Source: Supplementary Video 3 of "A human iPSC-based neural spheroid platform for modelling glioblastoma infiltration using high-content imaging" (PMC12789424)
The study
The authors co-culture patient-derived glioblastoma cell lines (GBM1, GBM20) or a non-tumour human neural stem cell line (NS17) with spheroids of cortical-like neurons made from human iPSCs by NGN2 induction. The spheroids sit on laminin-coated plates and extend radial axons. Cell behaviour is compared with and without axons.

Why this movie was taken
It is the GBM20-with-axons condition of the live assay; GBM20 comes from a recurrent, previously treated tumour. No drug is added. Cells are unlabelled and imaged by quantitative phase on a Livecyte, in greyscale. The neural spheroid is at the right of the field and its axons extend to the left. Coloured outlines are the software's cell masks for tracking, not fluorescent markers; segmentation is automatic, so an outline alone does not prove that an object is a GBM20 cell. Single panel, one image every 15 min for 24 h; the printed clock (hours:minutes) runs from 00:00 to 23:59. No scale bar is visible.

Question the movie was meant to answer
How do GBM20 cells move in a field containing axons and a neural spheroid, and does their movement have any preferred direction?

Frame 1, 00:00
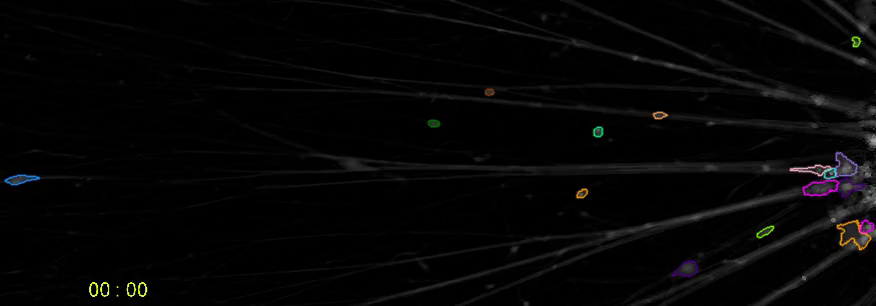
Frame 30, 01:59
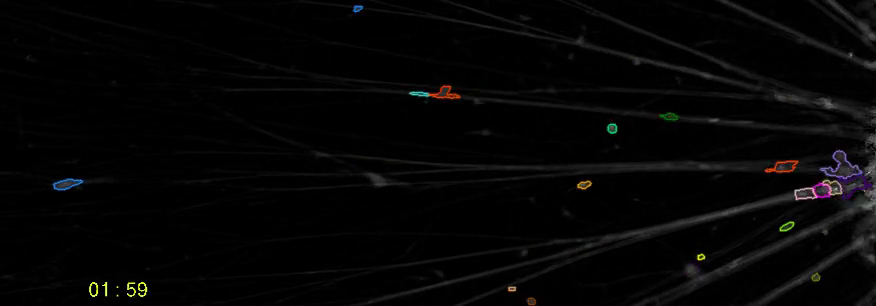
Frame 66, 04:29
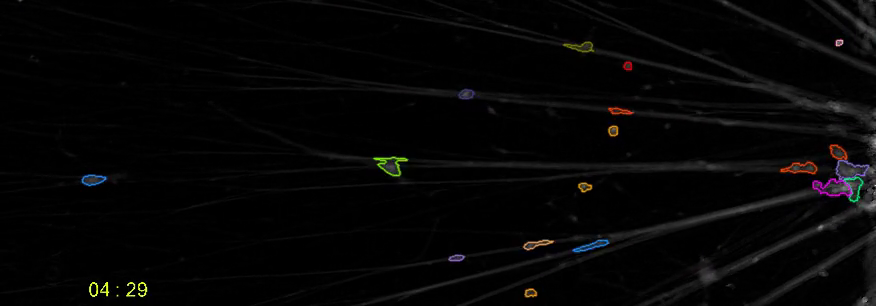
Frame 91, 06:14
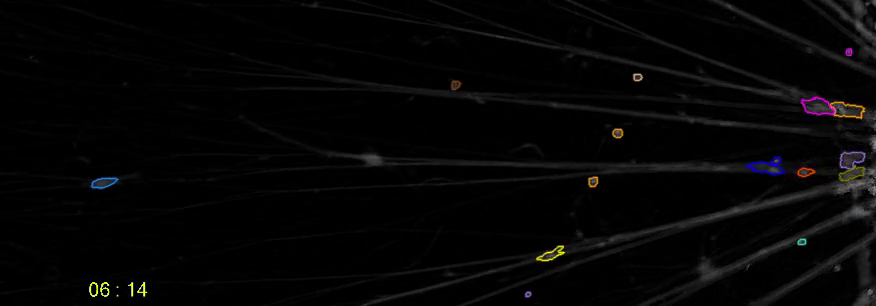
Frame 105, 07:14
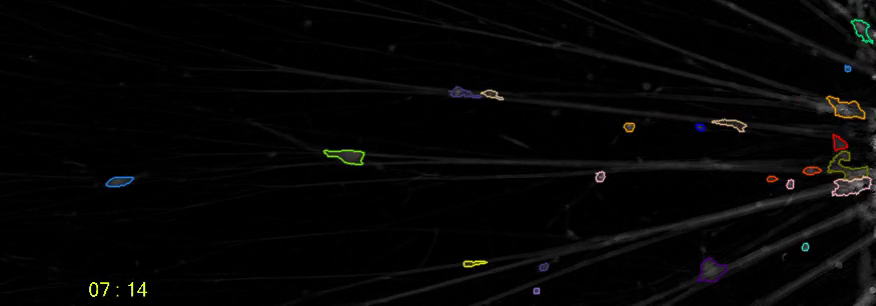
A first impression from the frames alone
Objects lying off the bundles share a slow inward drift over many hours. Seen: short intervals look like jiggling, but across the whole movie two compact mid-field objects, one above and one below the central bundle, move inward with little net reversal. Other small objects nearer the lower bundle also end inward. By eye their long-term rate resembles that of the proximal axonal swellings and of the star-shaped body before about 13:00. My early statement that a general drift is unlikely covers minutes to a few hours, not the day. Inference: fine neurites or the matrix between visible bundles may be hauled toward the spheroid, carrying passengers. This bears on the movie's question, because it would create a false inward preference in automatic tracks.

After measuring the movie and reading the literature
Axons creep toward spheroid, carrying some small objects
Near the neuron ball, axons and many small objects between them creep toward it at roughly 2-5 micrometres an hour while the far end of the field stays still, so part of the "movement toward the spheroid" scored by automatic tracking may be passive.

What cannot be tested comes first: these movies have no beads, cell label or tension release, so whether off-bundle objects are towed or move themselves is undecided. The drift itself is measured.

The first reader saw objects between axon bundles drifting toward the spheroid at similar rates. In the main movie two of two key objects advanced about 75-80 px in 15-18 h, 4-5 px/h. A central-bundle swelling moved 3.2 px/h all day and the star-shaped body 2.6 px/h until 13 h before turning outward. Off-bundle tracks were inward in 10/11 cases near the spheroid and 7/7 in mid-field, against 20/42 in the distal quarter. Stage drift is therefore excluded, and the effect fades distally as the reader predicted.

"Shared" is too strong. Both key objects stopped beside the central bundle while its swelling went on. Main-movie tracks classed as on-bundle were not significantly inward (6/8 and 1/3), so bundle movement there rests on kymographs and individually followed swellings. A few proximal marks stayed still. In NS17 and GBM1 the bundles moved inward (9/10 and 15/18 at x 600-780), while off-bundle objects moved more slowly. A carried sheet of matrix is unlikely; towing by individual neurites, perhaps with zippering, is the best inference.

For the movie's question, outlined tracks moved inward at about 3 px/h in three of three axon movies and in none of three without axons. Subtracting a drift profile left no significant inward mean in any (N=20, 38, 49), but I set that profile from the same movies. The main-movie effect is carried by 14 small outlined objects, which may not be tumour cells. Six large ones kept a positive, non-significant mean. The data neither show nor exclude attraction of GBM20 cells.

The paper reads the inward enrichment in all three lines as directed migration and, in the passages, Figs 2-3 and supplement text examined, mentions no drift correction. Its horizontality index would be affected less than the left-right asymmetry.

Hauling of proximal axons by an explant is already published (PMC5478281), as is axon-bundle contraction (PMC10999686). What remains new is its appearance in a human spheroid/glioma assay with loosely coupled small objects, and the possible bias in automatic direction scores; six searches found no such report. Plate-bound and axon-bound beads plus labelled cells would settle it.

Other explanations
Stage drift or uniform shift (<2%): distal 20/42 inward with median near zero; no significant bias without axons.
Active migration or attraction of individual objects (about 20% as main cause for the small ones): fits stepwise motion and the halt at the bundle; does not readily explain inward swellings in all three axon movies. For large cells it stays fully possible.
Retrograde transport of swellings along static axons (about 10-15%): fits bundle swellings and, in part, still markers on a bundle such as (490,93); does not explain off-bundle objects. Kymographs cannot fully separate it from bulk sliding.
Zippering of side branches moving forks and passengers (20-30% as a contributor): fits the two objects converging near x=670 and the upper object's sideways shift (y 130 to 154).
Tracking artefact: identities break when mask colours change; the two key objects were therefore checked in 2 h panels. Other blob tracks were not each checked by eye, and some fast ones may be cells or identity swaps.

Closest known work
Nearest opened (passages): PMC5478281. Mouse olfactory explants: explant contraction pulls the axon network, and in one experiment an explant moves and pulls the proximal bundle while the rest does not immediately retract. Same: proximal hauling with a still distal part. Differs: mouse, no tumour co-culture; passengers and cell-tracking bias not described in the passages read.
PMC10999686 (opened, passages): axon tracts in 3D columns contract and pull rat neuronal aggregates together over days. Same: contractile bundles. Differs: two joined aggregates, no passengers described.
Search-result openings only: PMC4699001 (zippering), PMC5544698 and PMC3823856 (bulk forward movement in growing neurites, the opposite direction), PMC5561127 (zebrafish axons extended by displaced cell bodies).
Source PMC12789424: opened in part.
Left as new: loosely coupled small objects moving inward with the proximal network in a human spheroid/glioma assay, and their possible weight in automatic direction scores.

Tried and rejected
Texture cross-correlation and blob-image cross-correlation gave mostly near-zero lag, formally against drift. I reject them because bundle edges correlate with themselves (aperture problem) and they miss the 3 px/h swelling visible in kymographs and point tracking; this failure is reported, not hidden. In blob correlation some proximal bins did give 2-4 px/h. First on/off mask too inclusive, replaced in a check. A flat 3 px/h subtraction on small objects at x 430-780 took inward counts from 12/14 to 8/14 (main), 16/22 to 11/22 (NS17) and 16/22 to 2/22 (GBM1), clearly over-correcting GBM1. All-blob tracks in the GBM1 no-axon movie show a slight inward median (0.3-0.4 px/h at x 330-770). Automatic seeds for the upper object failed late and were checked by eye. A check returned nothing. Not run: held-out drift correction, step-synchrony test, per-track visual check.

